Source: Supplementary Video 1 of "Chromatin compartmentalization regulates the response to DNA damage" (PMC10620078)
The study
The authors induce DNA double-strand breaks at known genome positions in human DIvA cells (U2OS cells carrying the restriction enzyme AsiSI fused to an oestrogen-receptor domain, activated by adding hydroxytamoxifen) and study how chromosomes are organised in the nucleus after damage.

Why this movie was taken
It is one of several live examples accompanying the chromosome-contact (Hi-C) data. The cells express 53BP1-GFP, a DNA-damage-response protein that accumulates on chromatin around breaks as foci; it is shown in white on black. Imaging is 3D super-resolution random illumination microscopy (RIM), corrected for bleaching and drift. A single panel shows a 3D rendering of a small part of one nucleus, about 8 × 6 × 2 µm, with axes marked in µm (X red, Y green, Z blue). Volumes are 40 s apart, for 34 min. No clock is printed; the exact time after break induction is not stated for this file (the related figure says filming began 20 min after induction).

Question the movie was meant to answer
How do the number, position and shape of 53BP1-GFP foci behave over time in a living nucleus after double-strand breaks?

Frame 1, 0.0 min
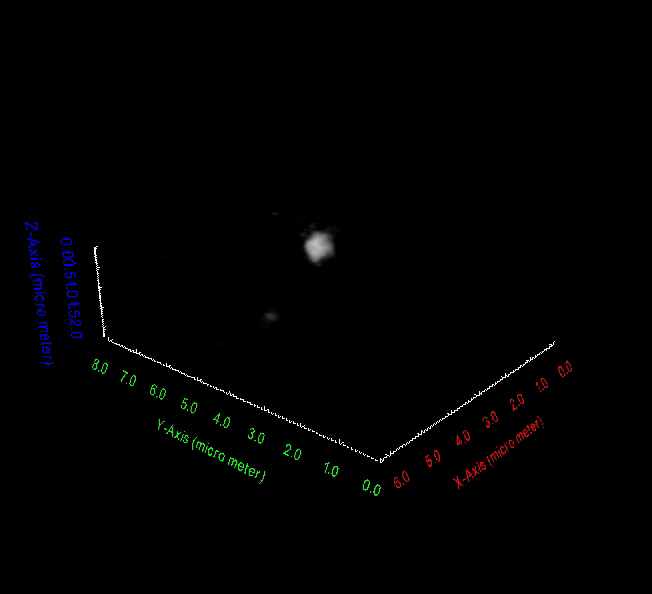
This nucleus is responding to DNA double-strand breaks by gathering 53BP1 on the chromatin around them. In DIvA cells, hydroxytamoxifen sends AsiSI into the nucleus, where it cuts at known sites. From other work, the kinase ATM then phosphorylates H2AX across up to about a megabase around a break, and MDC1, RNF8 and RNF168 lead to ubiquitination of H2A. 53BP1 dimers bind that mark together with methylated H4K20, assemble into oligomers, and restrain resection of the DNA ends (PMC7666136). A focus therefore reports a modified chromatin domain, much larger than the break itself. Because chromatin moves and 53BP1 self-associates, damaged domains can meet, and the movie tests whether foci stay separate, change shape or fuse.

The response is already under way here: one compact, slightly angular domain, roughly 0.6–0.7 µm across, holds most of the 53BP1-GFP, with faint wisps at its edge. A second, much weaker focus lies about 2 µm or more away, probably a smaller domain or one still recruiting, or losing, 53BP1. The large focus could be one heavily modified domain or several breaks already clustered; a single time point cannot separate these. Nor can 53BP1 alone distinguish AsiSI cuts from spontaneous damage, such as 53BP1 bodies left by replication stress.

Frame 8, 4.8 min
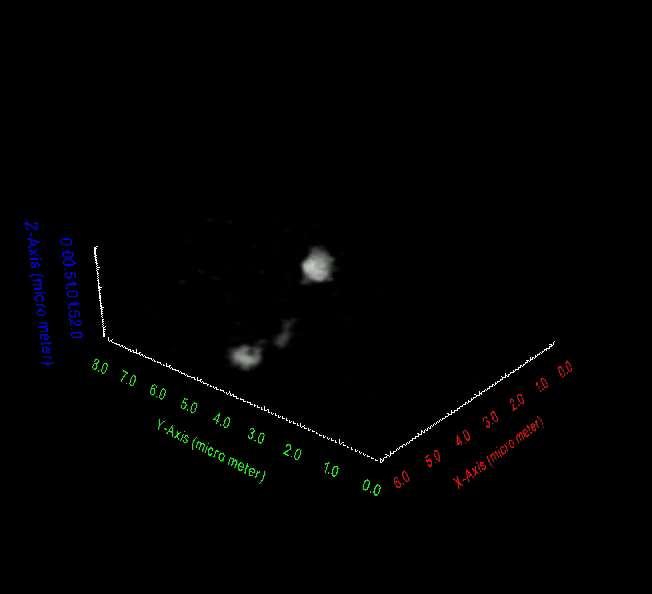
The nucleus now shows 53BP1 on three separate chromatin domains, and no two have fused. The large domain persists throughout: its lobes and wisps change every 40 s and its projected area swells by about 60% at 0.7 min before returning, yet it stays one compact body, as expected if a stable chromatin scaffold holds exchanging 53BP1. It shifts by about half a micrometre, mostly before 2.7 min; with one reference object, residual nuclear motion could account for this.

The weak focus drops almost out of sight at 0.7 min, leaving only faint traces near the same place until two foci appear at 4.1 min, one of them near that site and possibly the same domain. A domain hovering at the edge of the 2 µm-deep volume, or one that holds very little 53BP1, would behave this way. By 4.8 min the farther focus has become brighter and larger, with a dim interior, and the nearer one has elongated. This could be rapid 53BP1 loading, but such sudden onset could equally be damaged chromatin moving into the volume. The dim interior fits the 53BP1 subcompartments found in other live super-resolution work (PMC12461648).

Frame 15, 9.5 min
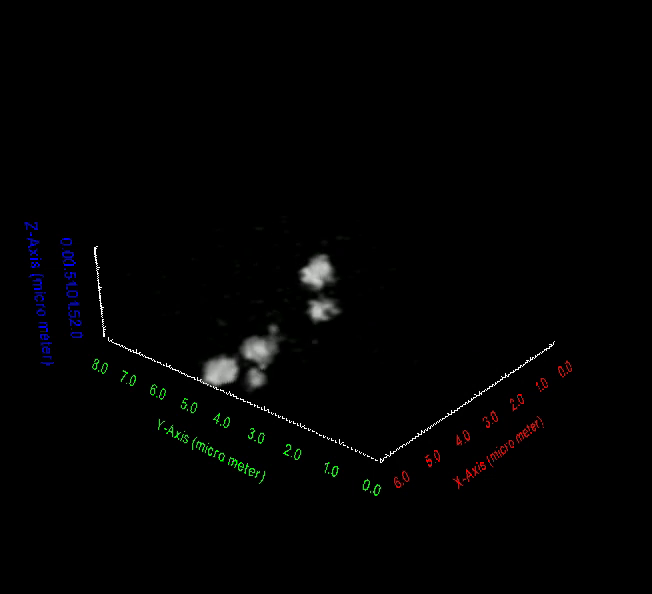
The nucleus now carries five 53BP1 domains instead of three, and the increase comes from new foci, with no visible splitting of the first one. The two younger domains grow over several minutes: by 6.8 min the nearer one has filled out from a thin strand into a lobed body, and by 9.5 min the farther one matches the original in size and brightness. A small focus appears beside this pair by 8.2 min; another appears near the original domain at 8.8 min and is much larger, with a dim interior, 40 s later.

Stepwise growth favours progressive 53BP1 loading as ubiquitination spreads, probably at breaks cut or marked at different times. Damaged chromatin entering the volume remains possible: the younger pair shifts together by roughly 0.7 µm while the original domain barely moves, as nuclear tilting or local chromatin flow could produce. The domains crowd together, but no fusion between separate foci is clear, and apparent contacts may be overlap in depth.

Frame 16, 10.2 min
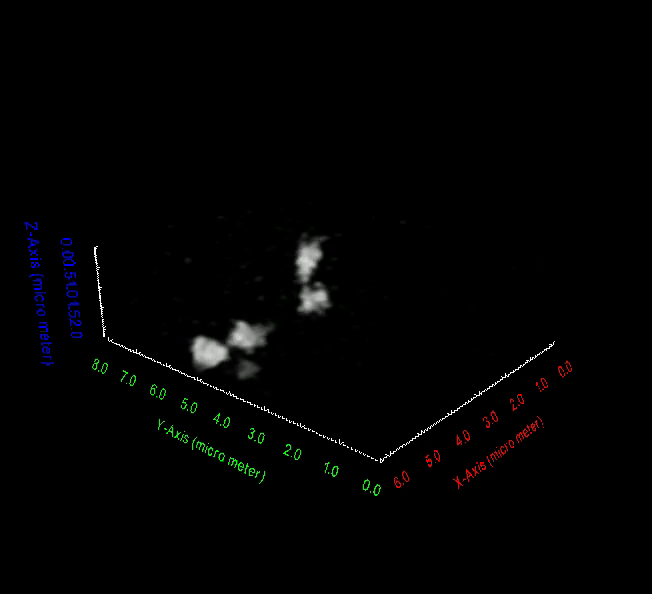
The nucleus keeps all five 53BP1 domains, but they have moved together, by very roughly 0.4 µm in this projection. So coherent a shift over 40 s points to the nucleus or a large chromatin region moving, or to residual drift, rather than independent movement of each break.

Beyond that shared motion, the domains themselves reshape. The original one stretches toward its newest neighbour, leaving only a narrow gap. That neighbour's notched form gives way to two bright lobes. In the other group, the two larger domains now almost touch, and the middle one becomes angular, its small satellite replaced by an arm. Flexible chromatin carrying rapidly exchanging 53BP1 could rearrange this way, but bodies that look close may still be separated in depth, so I would not call this fusion.

The small focus beside that group dims clearly, so its growth was not sustained. It may be losing 53BP1 or partly leaving the imaged volume.

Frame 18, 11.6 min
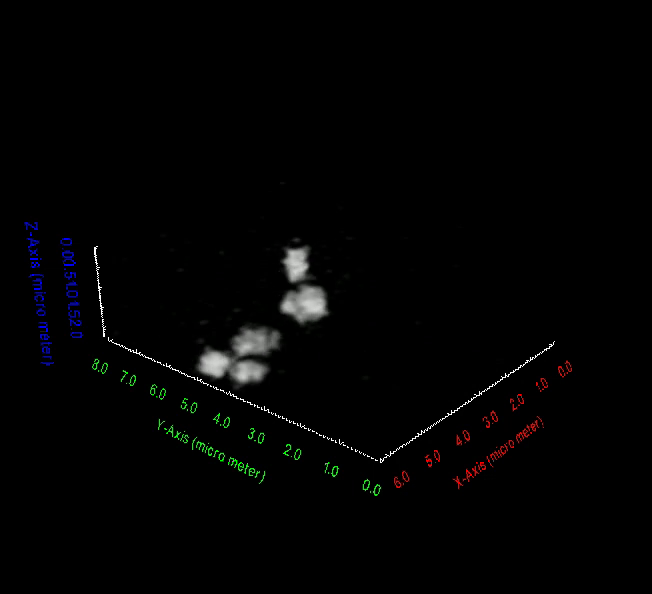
The nucleus still holds five separate 53BP1 domains, but 53BP1 is now shared more evenly among them. The small focus that had dimmed recovers by 10.9 min, and by 11.6 min it is a lobed body about 1 µm long, so its dimming was not lasting loss of 53BP1. Such quick reversal suggests chromatin moving partly out of the thin volume and back, though renewed loading could contribute.

The original domain first shortens, reopening the gap to its neighbour, so their approach did not lead to fusion. That neighbour rounds up, then enlarges and gains a side lobe. No separate focus is seen approaching, so the lobe is probably unfolding chromatin or material from another depth. The middle domain instead broadens and dims, as if its scaffold loosened or turned.

The two groups also draw roughly 0.3 µm closer in projection. Uniform drift cannot do that; local chromatin motion or nuclear tilting could. Narrow dark gaps still mark most boundaries, consistent with clustering without clear fusion.

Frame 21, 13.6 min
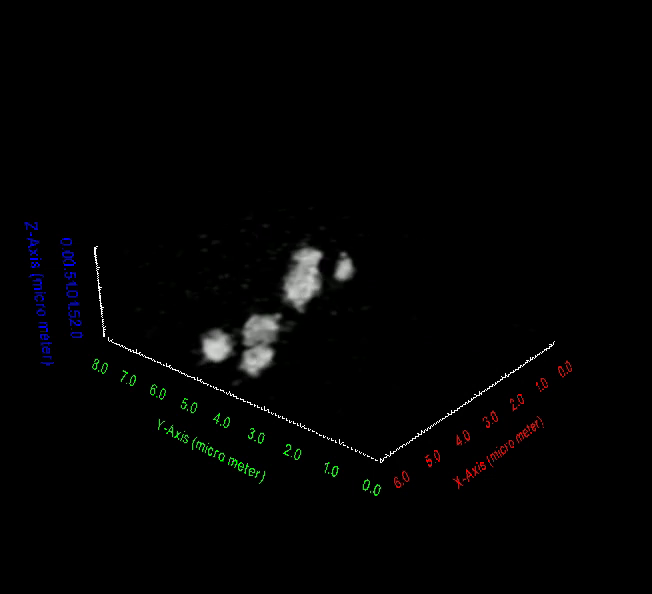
Two damaged chromatin domains in this nucleus now look joined, the strongest candidate for fusion so far. The original domain and its enlarged neighbour meet by 12.2 min with a faint seam, become continuous with a waist by 12.9 min, and form one elongated body, roughly 1.4 µm long in projection, by 13.6 min. The pair also shortens overall, as 53BP1 self-association between touching domains might produce. Their combined projected area falls by only about 14% as they meet, so they mainly abut rather than stack, but some overlap in depth remains possible and persistence is the test.

The other group shows why: its middle and small domains appear continuous at 12.9 min, yet a dark seam separates them again 40 s later. That contact was transient or only overlap. The middle domain also extends a small, nearly detached piece that is an attached arm by 12.9 min, suggesting flexible chromatin, while the third domain becomes more isolated.

A new focus appears dimly beside the original pair at 12.2 min and is compact and brighter by 13.6 min, consistent with 53BP1 loading or entry into the volume.

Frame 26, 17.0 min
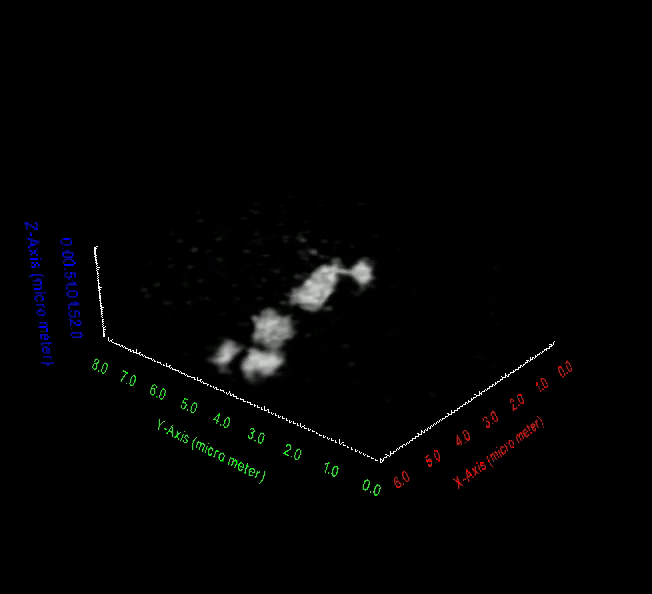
The fused 53BP1 domain passes its first persistence test: the merged body remains continuous for over three minutes. That makes chance overlap in depth less likely and favours real fusion. It has not rounded up, though. It puts out a spike at 14.3 min, pinches into a head and neck at 15.0 min, then becomes a shorter wedge, suggesting that linked chromatin restrains it.

The newest focus reaches toward this body. It extends an arm at 15.0 min, wisps face each other across the gap by 15.6 min, and a thin strand spans the roughly 0.4 µm between them at 17.0 min. This is probably a 53BP1-coated chromatin fibre; a strand seen in one volume does not yet show that the two domains are joining.

The middle and small domains touch repeatedly, blending at 15.6 min, yet a narrow gap reappears by 17.0 min, so contact alone does not ensure fusion. The third domain shrinks and becomes irregular while the small one broadens; loss of 53BP1 or partial exit from the volume could explain the shrinkage, and transfer between them is unproven.

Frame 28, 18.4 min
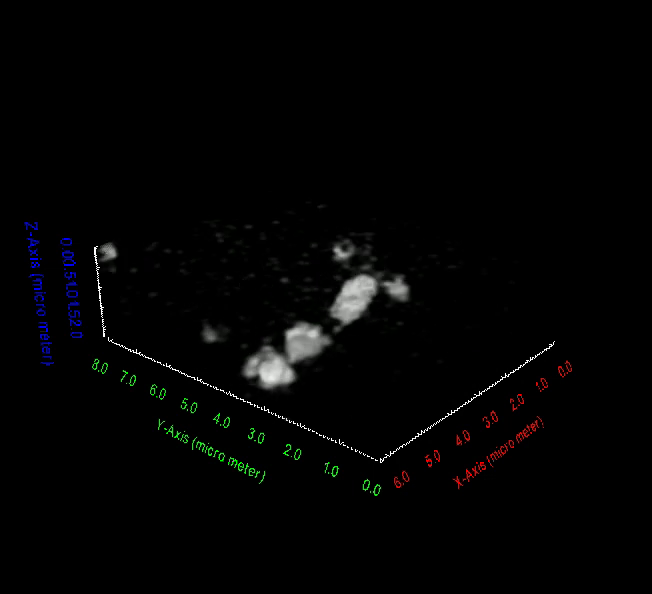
The whole damaged region moves in one direction between 17.7 and 18.4 min, by roughly 0.5–0.7 µm in projection around the fused body and about 0.4 µm in the other group, as three distant, weaker 53BP1 foci appear. One is a small ring near the fused body, one lies beyond the third domain where a faint spot preceded it, and one sits at the volume's far corner. The shift runs away from that corner, so it would carry marked chromatin into view there; near-simultaneous appearance favours nuclear motion or residual drift over synchronous 53BP1 loading, and makes entry likelier for some earlier sudden arrivals too.

The strand to the newest focus is gone by 17.7 min and the gap persists, so that contact was not fusion. The fused body has stayed continuous for almost five minutes; it transiently shows a ring-like end, then compacts into an oblong.

The third and small domains close their gap and now form one lobed body, a crescent beside a bright core. This could be fusion, but the concurrent shift may include tilt that stacks them in depth. The middle domain almost touches them.

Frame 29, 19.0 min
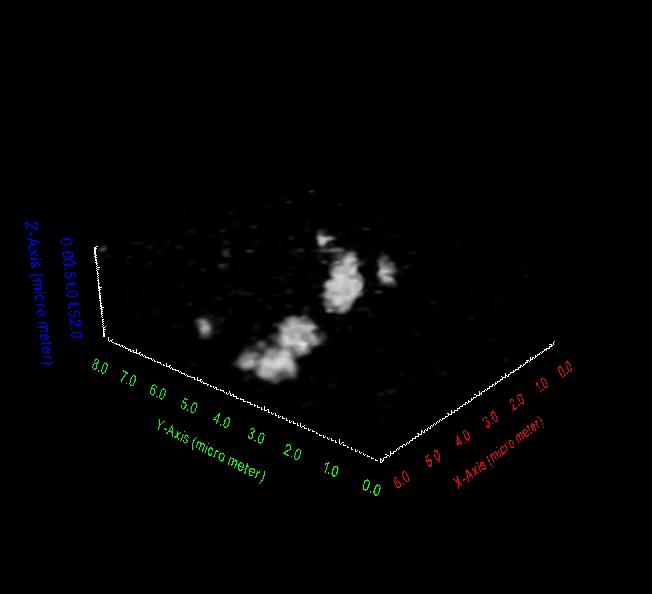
The damaged chromatin keeps shifting, but unevenly. The fused body and its newest neighbour move together by roughly 0.4 µm in projection, while the middle domain and the joined third and small domains move about half as far. Uniform drift cannot explain that gradient; nuclear rotation or tilt, or local chromatin deformation, could. The far-corner focus has almost vanished at the volume's boundary, which fits entry and exit better than rapid 53BP1 loading and loss.

The fused body stays continuous, now for over five minutes, but turns, lengthens and narrows at one end, so it remains deformable rather than settling into a sphere. The newest focus withdraws its arm and their gap widens, weakening the case for another fusion.

In the other group, the middle domain now meets the bright core without a clear gap, while the crescent opens into a side lobe joined by a narrow waist. These three domains are clustered, but earlier contacts here reversed, so fusion is still unproven.

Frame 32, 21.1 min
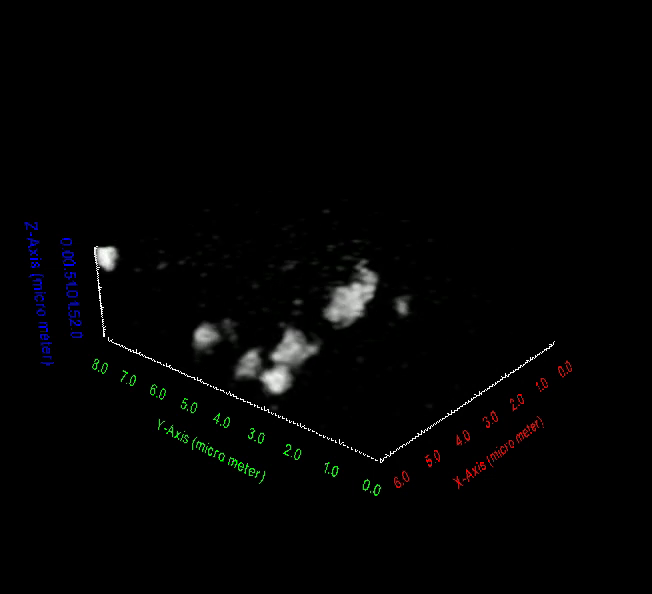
Contact between damaged domains reverses in one group while the older merger holds. The crescent-shaped lobe separates from the bright core, leaving a clear dark gap by 20.4 min that is still present at 21.1 min. What looked like one joined body at 18.4 min was therefore transient contact or overlap in depth, not lasting fusion. The middle domain stays pressed against the core across a narrow seam while extending an arm. As the gap opens, the centres of core and crescent each move by only about 0.1–0.2 µm; the crescent is already thin at 19.7 min and the core narrows by 20.4 min, so reshaping or tilt parted them more than travel did.

The fused body remains continuous, now for over seven minutes. The small focus beside it reaches it as a beaded strand at 19.7 min, then is no longer separate; it may have merged or left the volume. The body later tapers into a ragged tail. The newest focus drifts farther away and shrinks.

The far-corner focus returns progressively at the boundary, consistent with re-entry. The isolated focus dims and then enlarges, through renewed 53BP1 loading or movement in depth.

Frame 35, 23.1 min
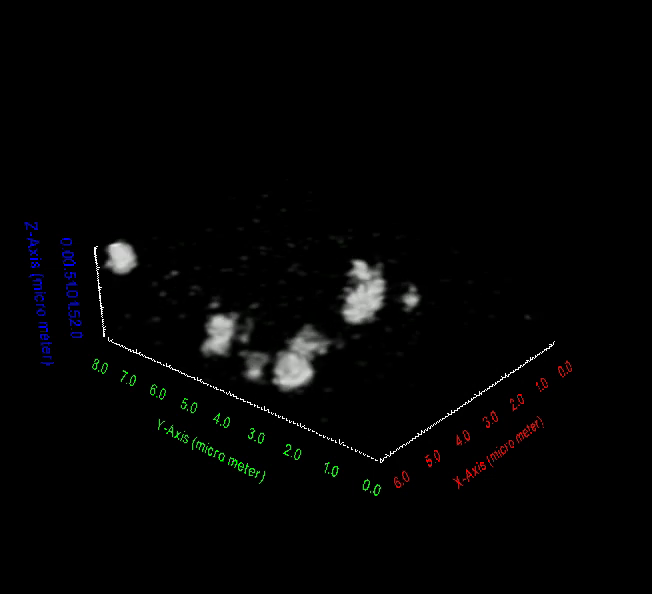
The core and middle 53BP1 domains come close to merging, but their union does not settle into one body. Their seam blurs at 21.8 min and they form a continuous block at 22.4 min, yet by 23.1 min a rounded core, about 1 µm across with a dimmer, ring-like interior, sits against a smaller, fainter middle domain. Some middle chromatin may have joined the core, but rotation or overlap in depth could produce the same redistribution. The separated crescent thins and fades, through 53BP1 loss or partial exit from the volume.

The older fused body stays connected, now for over nine minutes, while bending into a C and then pinching off a lobe at one end. Such flexibility without separation suits linked chromatin subdomains better than a freely rounding droplet.

The isolated focus grows into a lobed body. Most foci shift together by roughly 0.3–0.4 µm, mainly after 22.4 min, bringing the far-corner focus fully into view as a compact domain, which supports the entry explanation.

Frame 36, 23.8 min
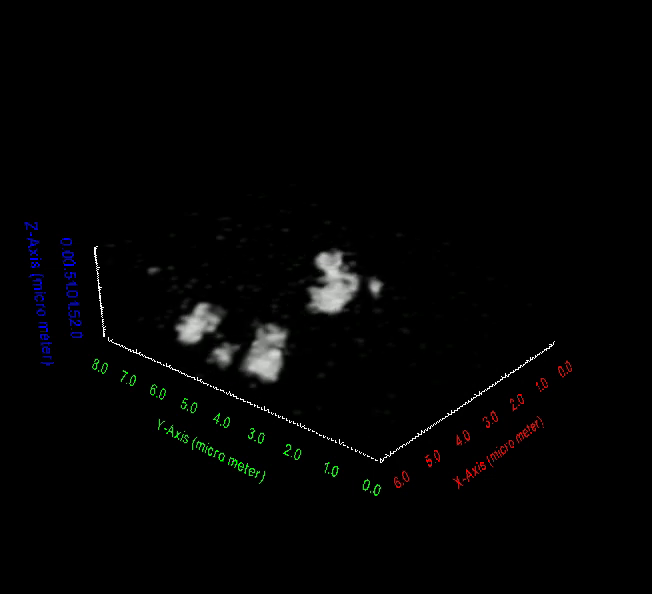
The damaged chromatin moves together again, by roughly 0.6–0.8 µm in projection within 40 s, the largest shared shift so far. Because both groups travel in much the same direction, nuclear motion or residual drift explains it better than breaks moving individually. The shift runs toward the far corner, and the compact focus there, bright 40 s earlier, is gone. Its abrupt loss is therefore most likely exit from the volume, not 53BP1 dissociation.

The core and middle domains close up again into one block about 1.2 µm long. The core's rounded, ring-like form disappears, so it was transient; 53BP1-coated chromatin may have spread between them, but earlier contacts here reversed and rotation could stack them.

The older fused body is still connected after about ten minutes, although its end lobe now hangs on a neck, with a small loop around a dim gap beside it. This again suggests flexible, linked chromatin subdomains. The crescent contracts into a small, irregular body, still separate from the core.

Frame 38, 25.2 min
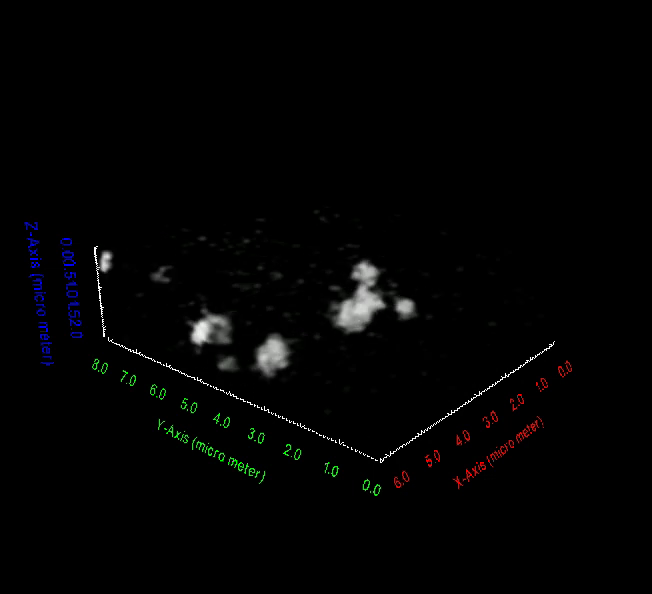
The core and middle domains now give way to one compact 53BP1 body, a little under 1 µm long with no clear seam, but it did not form by smooth coalescence. At 24.5 min their block dims and opens into a three-armed shape with an internal dark cleft, and at 25.2 min it is compact and bright again. Its projected area is only about half that of the earlier block, no more than one of the two domains covered before. Fusion would keep both domains' material in view, so one of them may instead have left the volume or lost its 53BP1. The isolated focus and crescent also dim or shrink at 24.5 min, which favours displacement in depth.

The last shift reverses after 24.5 min, but very unevenly: the older fused body moves back by roughly 0.8 µm in projection and the newest focus slightly farther, the isolated focus by less than half that, and the core–middle body by only about 0.2 µm. Uniform drift cannot do this; nuclear rotation or local chromatin deformation could. The far-corner focus reappears at the boundary, which favours exit and re-entry over 53BP1 loss.

The fused body stays linked after more than eleven minutes, but its end lobe hangs on a thin neck. The isolated focus opens around a dim interior beside a bright edge, as 53BP1 chromatin subdomains might when rearranging or turning.

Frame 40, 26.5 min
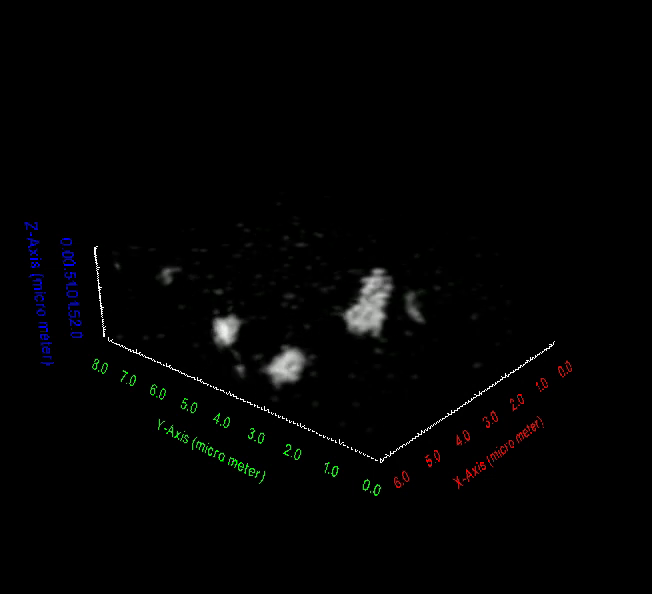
The older fused 53BP1 body closes up: by 25.8 min its hanging lobe and neck are absorbed into a broad, continuous mass, and by 26.5 min it is a ragged wedge. After about thirteen minutes linked, the lobe looks like a flexible part of the same domain, not a separate focus breaking away.

The core–middle body opens into a large mass with two small upper lobes, then closes again around a tiny dark pit. Its parts evidently stay together while rearranging. That cohesion would suit a merged body, but a single lobed domain would do the same, and its area stays near half that of the former block.

At 25.8 min the newest focus almost vanishes and the isolated one shrinks. The first returns as a thin crescent and the second as a compact bright body, so movement in depth is likelier than 53BP1 loss. The far-corner focus disappears although its neighbours shift slightly away from that boundary, so sideways exit does not explain this loss; depth displacement or 53BP1 loss remains possible. The old crescent thins to a faint strand pointing toward the isolated focus, without a proven connection.

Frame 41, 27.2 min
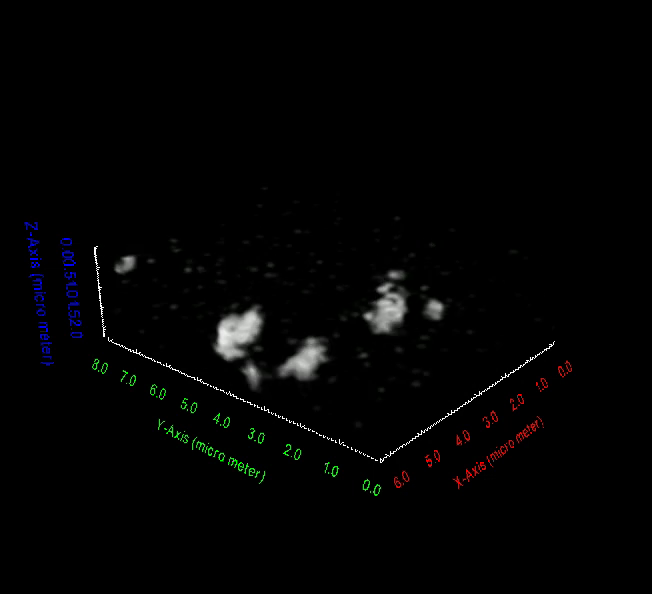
The older fused 53BP1 body loosens at one end: its broad wedge shrinks to a lobed main mass about 1 µm across, with two small caps almost detached by narrow dark gaps. After more than thirteen minutes joined, this is its clearest hint of partial break-up, but it re-absorbed a hanging lobe before, and tilt could hide the links. The core–middle body stays in one piece. Its dark pit closes and it stretches into an irregular wedge, so merger remains plausible.

The isolated focus nearly doubles in width, to about 1.3 µm, and reopens around a small dim pit, while the old crescent thickens from a strand into a spindle still separated from it. Recovery within 40 s favours chromatin returning from another depth over fresh 53BP1 loading.

Most domains shift together by roughly 0.5 µm, away from the far corner, where a compact focus reappears beside the boundary. Re-entry again looks likelier than 53BP1 loss and reloading. A weak hook-shaped focus nearby vanishes, its fate unclear.

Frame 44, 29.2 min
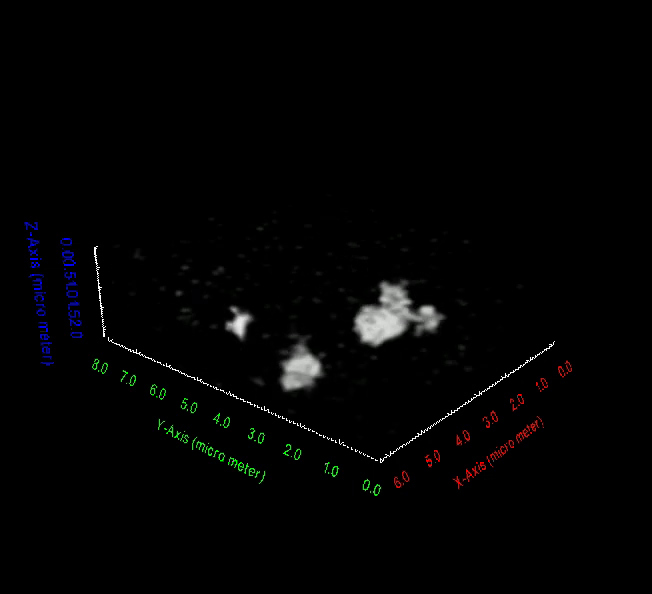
The older fused 53BP1 body recovers from its apparent break-up. Its main mass rounds up around several dark pits by 27.9 min, and the detached-looking caps reconnect as a beaded stalk, then a broad lobe by 29.2 min. Still joined after more than fifteen minutes, it behaves as linked, flexible subdomains.

The newest focus has also reached this body: a faint strand at 27.9 min is lost, but a thicker bridge connects them at 29.2 min. Their earlier strand broke, so this is renewed contact, not yet fusion.

The core–middle body rounds up, then a dark seam crosses it, perhaps an old boundary re-emerging or a fold within one domain. The crescent nears it at 28.6 min, then nearly vanishes; a faint trace left close to its old position argues against simple absorption.

The isolated focus loses more than 60% of its projected area within 40 s while staying bright. The far-corner focus fades out by 28.6 min, and the weak hook-shaped focus near it, back at 27.9 min, is gone by 29.2 min. Displacement in depth could explain these losses, though 53BP1 loss is possible.

